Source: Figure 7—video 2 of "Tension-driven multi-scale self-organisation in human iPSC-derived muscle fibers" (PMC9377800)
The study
The authors grow human stem-cell-derived myofibers on a flat, unpatterned Matrigel-coated surface and study how fibers, bundles and sarcomeres form. They sort fibers by appearance into myotubes, immature, transitional and mature myofibers, and cut live ones with a near-infrared femtosecond laser to probe their mechanics.

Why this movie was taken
It belongs to the laser-cutting experiments and shows two separate fibers. Top panel: a transitional myofiber (periodic pattern of immature sarcomeres). Bottom panel: a mature myofiber (strongly periodic across the fiber width). Grey signal is probably GFP-titin, a sarcomere protein, as used for these two categories in the main figure; this caption does not name it. No treatment other than the cut is described. Spinning-disc imaging, 100 ms per frame; printed clocks run from 0 to 5.9 s. The time of the cut is not given. The printed scale bar is 10 µm (the caption says 100 µm).

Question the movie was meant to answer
How do transitional and mature myofibers move when they are cut by the laser, and do the two differ?

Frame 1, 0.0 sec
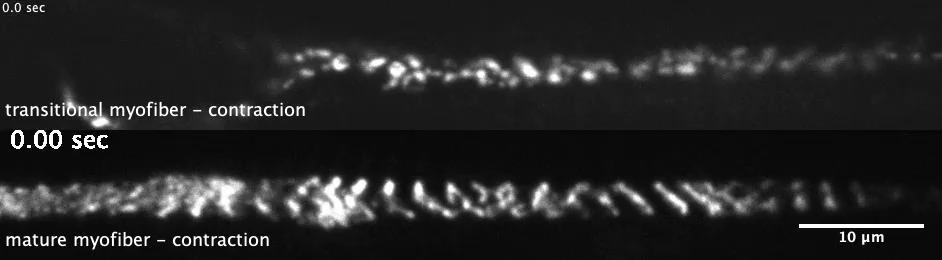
Each panel shows a multinucleate muscle fiber whose force comes from sarcomeres: myosin filaments pull actin filaments toward the sarcomere center, while titin spans each half-sarcomere from Z-disc to M-band as a molecular spring. Sarcomeres are linked in series, so tension passes along the fiber to its attachments. If a fiber is held under tension, severing it should let it shorten, at a pace set by elastic recoil, drag and any active contraction. Calcium entering through the wound could also trigger contraction, so movement alone will not separate these causes. The comparison asks whether sarcomere maturity changes the response.

The signal, probably GFP-titin, shows two stages of assembly. In the transitional fiber, titin sits in short, irregular clumps along a thin strand, with only hints of repeat, so its myofibrils are probably few and poorly aligned. In the mature fiber, titin forms bands across much of the width, many roughly 2–3 µm apart, a plausible sarcomere spacing that supports the 10 µm scale bar. Its order is uneven: bands tilt, and some stretches are crowded, perhaps from local shortening or misaligned myofibrils. One frame cannot show whether either fiber is contracting or already cut; the transitional fiber's tapering titin could be a natural end.

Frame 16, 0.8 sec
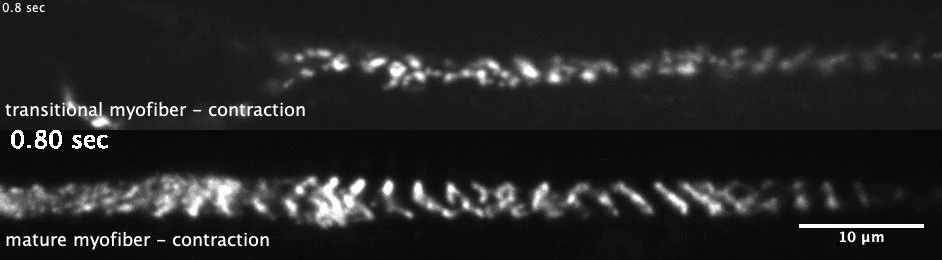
The transitional fiber holds still for these 0.8 s: its titin clumps keep their positions and spacing to within measurement error. The mature fiber is almost as quiet but not quite. Its titin bands drift slowly apart in both directions about a still middle, lengthening the visible stretch by roughly 0.5 µm, or just under 1%. That could be late relaxation after an earlier contraction, or a slow change of focus; it is far too small and smooth to be a twitch.

Stillness does not mean slack: a fiber anchored at both ends can carry steady tension while its sarcomeres stay the same length, with titin's spring force and any myosin pull balanced by the attachments. The crowded stretches of the mature fiber persist, so they are not a passing wave of contraction; misaligned myofibrils or a standing local shortening remain possible.

Elastic recoil is normally fastest right after a cut, so the lack of any decelerating retraction argues against a cut immediately before the recording began. Most likely neither fiber has yet been severed, which would make this the resting baseline.

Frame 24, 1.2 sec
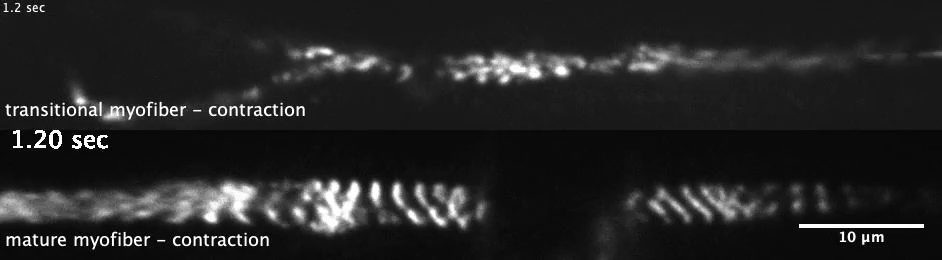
Both fibers are severed around clock 1.0 s, when titin blurs at one site in each, and both then seem to contract as well as recoil. The mature fiber's stumps spring apart: the gap is about 9–10 µm by 1.1 s and 11 µm by 1.2 s, and titin bands near the cut close up from roughly 2.4 to 1.7 µm. Yet titin farthest from the wound moves toward it, by over 1 µm on one side and about 0.7 µm on the other. Recoil alone should carry material away from a cut, so each stump is shortening from both ends, which points to myosin.

The transitional fiber opens only 2–3 µm, and its distant titin moves up to 2.6 µm toward the cut, packing the clumps together. The fastest inward motion lies about 13 µm from the wound at first and about 25 µm from it 0.1 s later, so the shortening spreads outward at roughly 100 µm/s. In other work membrane damage lets in calcium and hypercontracts muscle cells (PMC10499977), and calcium waves in heart cells travel at 50–100 µm/s (PMC13754233). A wound-triggered calcium wave is therefore plausible, though calcium is not imaged here.

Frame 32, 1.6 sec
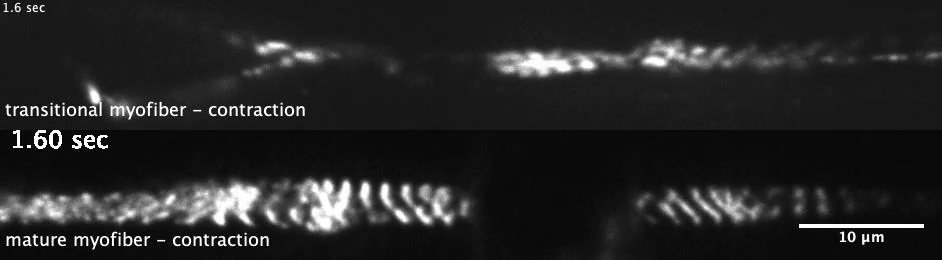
The transitional fiber now comes apart while its stumps shorten from both ends. The longer stump's edge withdraws about 4 µm at a steady 10 µm/s or less, while titin far along it travels up to 4 µm the other way, toward the wound; the stretch between loses about a fifth of its length in 0.4 s. Its inward motion dies away near the wound first and farther out later, so the shortening has spread along the stump. On the forked side, titin at the fork retracts about 3.5 µm and titin out on one branch moves over 1 µm to meet it. The faint cut end follows by only about 1 µm, so it already lags. Converging motion like this is hard to get from passive recoil and favours myosin-driven contraction.

The mature fiber behaves alike. Its gap widens only from about 11 to 13 µm, through both stumps, but distant titin on one side moves another 2.5 µm toward the cut while that stump's tip retracts about 1 µm. The stump thus shortens by about 12%, its near bands closing to around 1.5 µm. The distant smear sharpens as this inward motion slows.

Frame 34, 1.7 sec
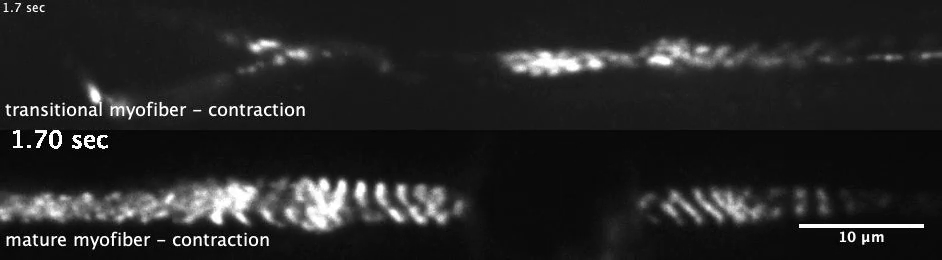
The transitional fiber keeps pulling apart with little loss of speed. Over 0.1 s its longer stump's edge withdraws about 0.8 µm and the forked side about 0.6 µm, widening the titin gap to roughly 8.5 µm. Retraction fades steadily along the longer stump, and titin at its far end still edges toward the wound, so shortening is spread through the whole visible length. On the forked side, the bright titin out on one branch, which had been moving toward the wound, has come to rest while the fork slides toward it. The branch between them therefore shortens, with pulls from its two sides now balanced there. Sustained, two-ended shortening still favours myosin.

In the mature fiber both stumps move slightly. One tip retracts about 0.4–0.5 µm and the other about 0.2 µm. On the faster side the motion fades evenly with distance from the wound, to nothing about 25 µm back, and titin beyond that drifts a little toward the cut. The bands are thus not simply being carried; every stretch of the stump, including its misaligned region, shortens by a small share.

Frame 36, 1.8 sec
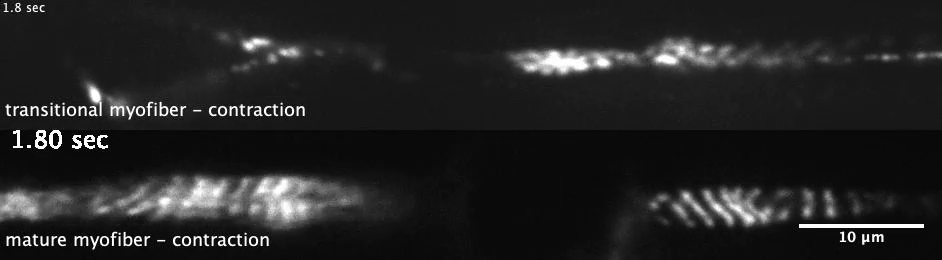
The mature fiber abruptly gives way again, and on both sides of the wound at once. Within about 0.1 s one stump's tip withdraws roughly 6–8 µm, at 60 µm/s or more, smearing its titin during the exposure and widening the gap from about 14 to over 20 µm. In the same 0.1 s the opposite stump steps back 0.6–1.0 µm, several times its earlier pace, with bands far from the tip shifting nearly as much as those near it. The stumps move in opposite directions, so this is not a shift of the specimen.

A joint restart does not fit simple viscoelastic relaxation. A fresh contraction running through the culture, or a shared hold that fails on both sides, would fit better. On the fast side a faint edge lying ahead of the titin moves only about 1 µm, so the sarcomere-bearing core probably pulls back from a titin-poor sleeve. The smear hides which bands moved where, so the place of shortening cannot be read.

The transitional fiber continues steadily, each side retracting about 0.6–0.8 µm. Titin on its outer branch stays put as the fork approaches.

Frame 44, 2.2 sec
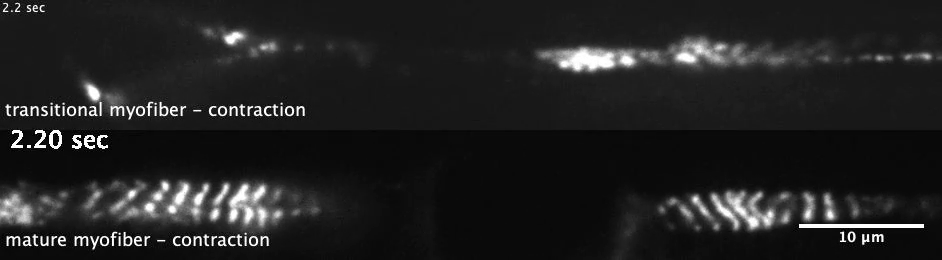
The mature fiber's abrupt release burns out quickly. Titin on the withdrawing stump is sharp again by 1.9 s, and retraction near its tip then slows from about 8 to 4 µm/s, leaving a gap near 28 µm. The titin there looks rearranged: bands lean the opposite way from before, about 1.5 µm apart, in two rows out of register. The stump has probably rolled, sheared or brought other myofibrils into focus, so bands cannot be matched across the jump. From 1.9 s their motion grades evenly from almost nothing at the distant titin cluster to fastest near the tip, so shortening is shared along the whole visible stump rather than placed at one end. Decay after a jump suits drag-limited recoil, and distributed shortening leaves room for contraction. The opposite stump moves about 0.8 µm, mostly just after the jump.

The transitional fiber still retracts at about 5–6 µm/s on its longer side. The shortening there now lies mostly behind the clumps, as far titin scarcely moves. On the forked side, the fork withdraws about 1.8 µm but the faint cut end only about 1 µm. That end trails and stretches, so the pull comes from the branches, probably myosin-driven.

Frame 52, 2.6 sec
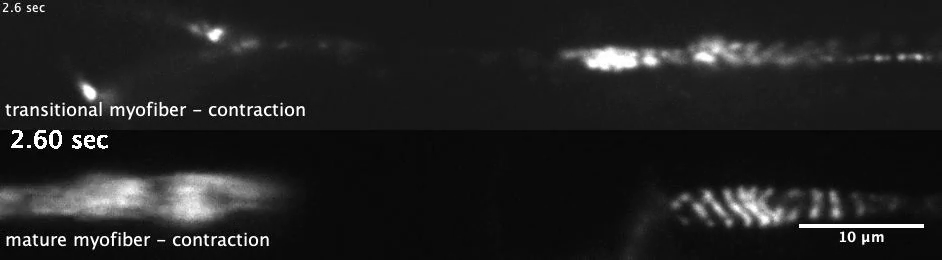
The mature fiber yields once more on both sides of the wound. Until 2.4 s one stump still shortens at up to 3–4 µm/s near its tip and the other almost rests; then both blur together at 2.5 s. One stump's bands show through their own smear, so it starts moving during that exposure. By 2.6 s the smear spans that whole visible stump, even the distant titin cluster that had held, so titin crosses at least one 1.5 µm band spacing per 0.1 s. The other stump shifts about 0.8 µm near its tip and 0.6 µm farther back, so it is mostly carried and shortens only slightly.

Simultaneous onset suggests a shared trigger. Faint material trailing from each stump, though not visibly joining them, disappears at the same moment. It may be residual membrane or cytoplasm that had held both ends; a fresh contraction, or another laser pulse, remains possible.

The transitional fiber shows no such jump. Its longer stump withdraws at about 5 µm/s and its forked side at about 3.5–4 µm/s, smooth pulling that still suits myosin.

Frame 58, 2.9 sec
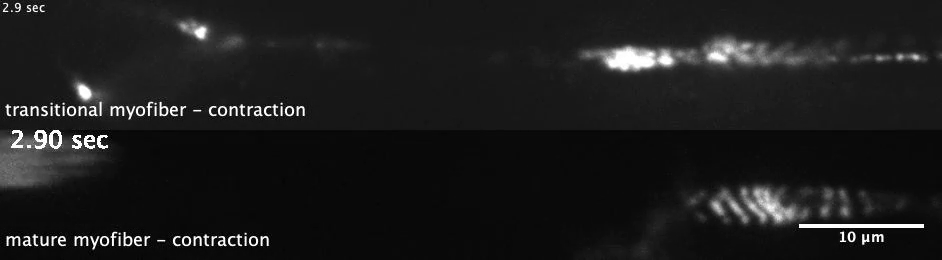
The mature fiber's release becomes a runaway. One stump's tip withdraws about 2, then 5, then 8 µm in successive 0.1 s steps, accelerating until little of its titin is in view. It also swings sideways by about 2 µm, so its lateral hold on the substrate is probably gone. A single drag-limited recoil should slow down; speeding up suggests attachments peeling one after another, a contraction growing stronger, or both. Its titin dims, perhaps from blur or lift out of focus, so shortening cannot be read there. The opposite stump keeps retracting at 4–5 µm/s: its tip withdraws another 1.3 µm and its farther bands nearly 1 µm, with banding intact. A faint strand trails from this tip, possibly a tether.

The transitional fiber keeps its even pace, about 5 µm/s on the longer side and 4 µm/s at the fork. Distant titin and the forked side's faint cut end stay nearly still, so that end stretches while shortening continues behind the clumps, consistent with myosin pulling against drag.

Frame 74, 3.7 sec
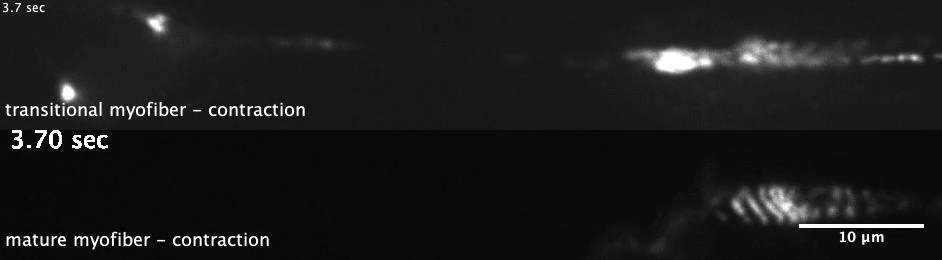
The transitional fiber, smooth until now, gives way briefly on both sides. Its retraction first slackens to about 3.5 µm/s on the longer stump and 2.5–3 µm/s at the fork; then between 3.5 and 3.6 s both sides speed up together, the longer stump to about 7 µm/s and the fork to about 8. The far strand, which had been still, is pulled back too. The two sides move in opposite directions, so the specimen has not shifted. A common hold may have failed, or contraction may have surged. By 3.7 s the main titin clump has withdrawn about 3.6 µm and the fork 3 µm. The next clump follows by about 2.5 µm, so shortening now includes the stump's near end. Titin on the outer branch also retreats about 1.3 µm, so it is no fixed anchor.

The mature fiber's runaway stump carries all of its visible titin out of view by 3.0 s, withdrawing at least another 7–8 µm within about 0.1 s and leaving a gap of over 50 µm. Its hold on the substrate here has probably failed. The opposite stump only creeps, about 2 µm and slowing; its near bands move more than its far ones, so its sarcomeres shorten slightly.

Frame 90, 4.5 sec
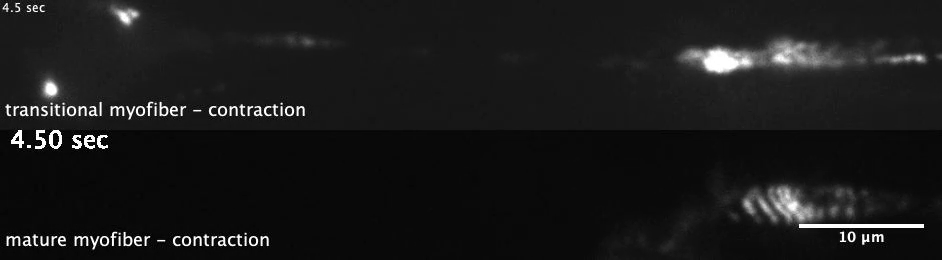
The transitional fiber keeps shortening on both sides, but the burst is spent within about 0.3 s and the pull then weakens. On the longer stump, the main titin clump withdraws about 3.7 µm, easing from nearly 7 to about 3 µm/s. The next clump moves about 2.5 µm and the far strand 1 µm or less, so most of the shortening lies between those two. The fork retracts about 2.5 µm while its faint cut end follows by about 1.4 µm, so this end is partly towed and still stretched. Titin on the outer branch gives way another 1.4 µm. A fast start that decays suits drag-limited release of held tension laid over slower contraction. Fading myosin drive, sarcomeres nearing their shortest length or rising resistance could add to the slowing; the movie cannot separate these.

The mature fiber's remaining stump is almost at rest: titin near its tip creeps 0.8–0.9 µm and far bands hardly at all. Its near bands stay distinct and its trailing strand persists, so this stump has kept its sarcomere order through severing.

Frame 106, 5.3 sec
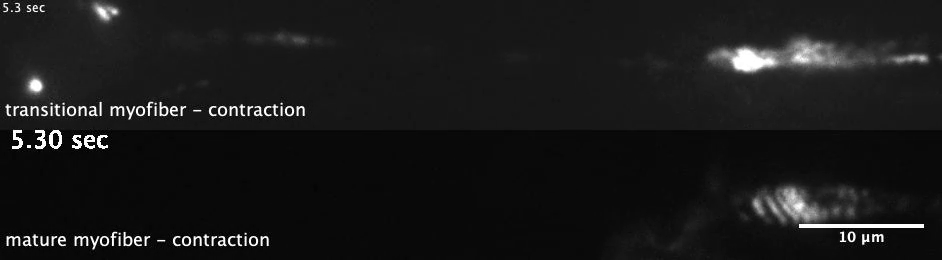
The transitional fiber is still shortening on both sides, but more weakly. On its longer stump the main titin clump withdraws about 2.2 µm, easing from about 3 to 2.3 µm/s. The next clump moves about 1.5 µm and the far strand only about 0.4 µm, so the region between them still supplies most of the shortening, with about 0.7 µm added between the two clumps. On the forked side, the fork retracts about 1.6 µm and the outer branch's titin follows by about 1.2 µm, so both are now drawn back largely together by tissue out of view. The faint cut end trails by only about 0.7 µm, so it keeps stretching. A gradual decline without a stop fits waning myosin drive or rising resistance, though slow viscoelastic recoil would look similar.

The mature fiber's remaining stump still creeps, up to about 0.8 µm near its tip and fading to nothing at its far end, so its visible sarcomeres probably shorten slightly. It shows no fresh release. The bands near its tip stay distinct, while those farther back are now too crowded to separate along much of the stump.

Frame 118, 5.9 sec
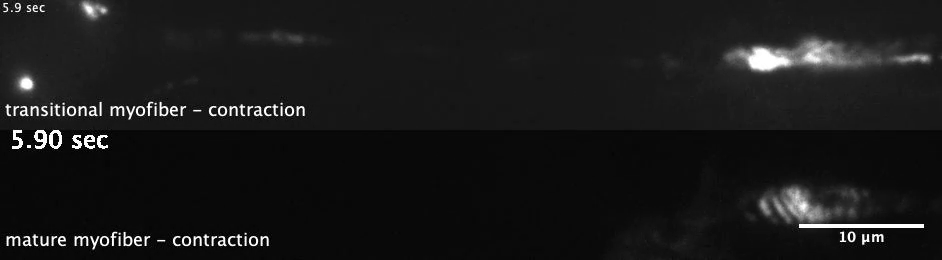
The transitional fiber is still shortening when the recording ends, though its pull keeps weakening. Its longer stump's main titin clump withdraws about 1.3 µm, slowing from roughly 2.3 to 1.9 µm/s, while the next clump moves about 0.9 µm and the far strand hardly at all. Shortening therefore continues both between the clumps and behind them. The fork and outer-branch titin retreat together by about 0.8–1 µm, towed by tissue out of view, and the faint cut end lags at a third to half of that.

The mature fiber's remaining stump creeps about 0.5 µm with the titin bands near its tip distinct, so it is nearly at mechanical rest.

The two fibers share more than they first seemed to: both shorten from both ends just after the cut, and both later give way on the two sides at once. They differ in scale. The mature one opens widely at once and then yields in violent releases, probably as holds fail under high tension; the transitional one draws back more smoothly, with one brief burst at 3.6 s. Both panels are labelled "contraction", and the early motion of distant titin toward the wound supports myosin activity better than the long retraction does, since slow recoil could look similar. One fiber of each kind cannot show that maturity causes the difference.

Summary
Titin-bearing sarcomeres link in series, so anchored fibers can hold tension. Both fibers stay nearly still until about 1.0 s, then are severed.

The mature fiber springs apart at once, opening about 11 µm by 1.2 s as titin bands near the wound close up. Distant titin meanwhile moves toward the cut, by nearly 4 µm on one side by 1.7 s, so that stump shortens from both ends. Both stumps are released again together at 1.8 s and from 2.5 s, one of them running out of view by 3.0 s, probably as holds fail. The other retracts about 8–9 µm between 1.6 and 5.9 s, stepwise until 2.9 s and then creeping; bands near its tip close from roughly 1.5 to 1.2 µm, still ordered.

The transitional fiber opens only 2–3 µm at first while distant titin moves up to about 5 µm toward the wound. It then draws back on both sides until the end, at 5–10 µm/s early and about 2 µm/s late, with one brief two-sided burst at 3.6 s. The early convergence suits myosin contraction, perhaps triggered by calcium entering the wound; elastic recoil probably acts as well.

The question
Both fibers retract from the cut and shorten, but differently. The mature fiber recoils widely at once (1.1–1.2 s), then yields in violent bursts (1.8, 2.5–3.0 s). The transitional fiber starts with a small gap and retracts more steadily from about 1.2 to 5.9 s, with a mild burst. The 1.2, 1.6, 1.8, 2.9, 3.7 and 5.9 s frames show this contrast.

The movie answers partly. It shows how these two fibers move, not why. In the study's companion line-cut movie, an immature fiber retracts smoothly to the end without distant titin moving inward, so long, smooth retraction alone is not evidence of contraction. A mature fiber there does show distant inward motion, but its stumps retract without violent jumps, so the bursts here need not be typical of maturity. There is one fiber per class, no calcium or myosin test, and one stump leaves view.

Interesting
1. Titin far from the wound moves toward it in both fibers. In the transitional fiber the fastest inward motion travels outward at roughly 50–120 µm/s between 1.0 and 1.3 s, close to calcium waves in heart cells (50–100 µm/s, PMC13754233). Confidence: high for the motion, moderate for contraction, low for a calcium wave. Test: image calcium during the cut, with and without blebbistatin or external calcium.

2. Each fiber restarts with both stumps moving apart in the same 0.1 s (mature 1.8 and 2.5 s, transitional 3.6 s). At 2.5 s faint material trailing from both mature stumps vanishes too. A shared hold may fail, or a new contraction or laser pulse intervene. In other cultures forceful contraction can detach muscle cells (PMC11047953). Confidence: high for the restarts, low for cause. Test: log pulses and image calcium, membrane and adhesions.

3. The transitional fiber's faint cut end lags behind its fork, their separation growing from about 7 to 18 µm between 1.6 and 5.9 s. A compliant, titin-poor, substrate-bound strand may be stretched by contracting branches. Confidence: high for lag, moderate for tethering. Test: label membrane, actin and integrins, or vary Matrigel adhesion.

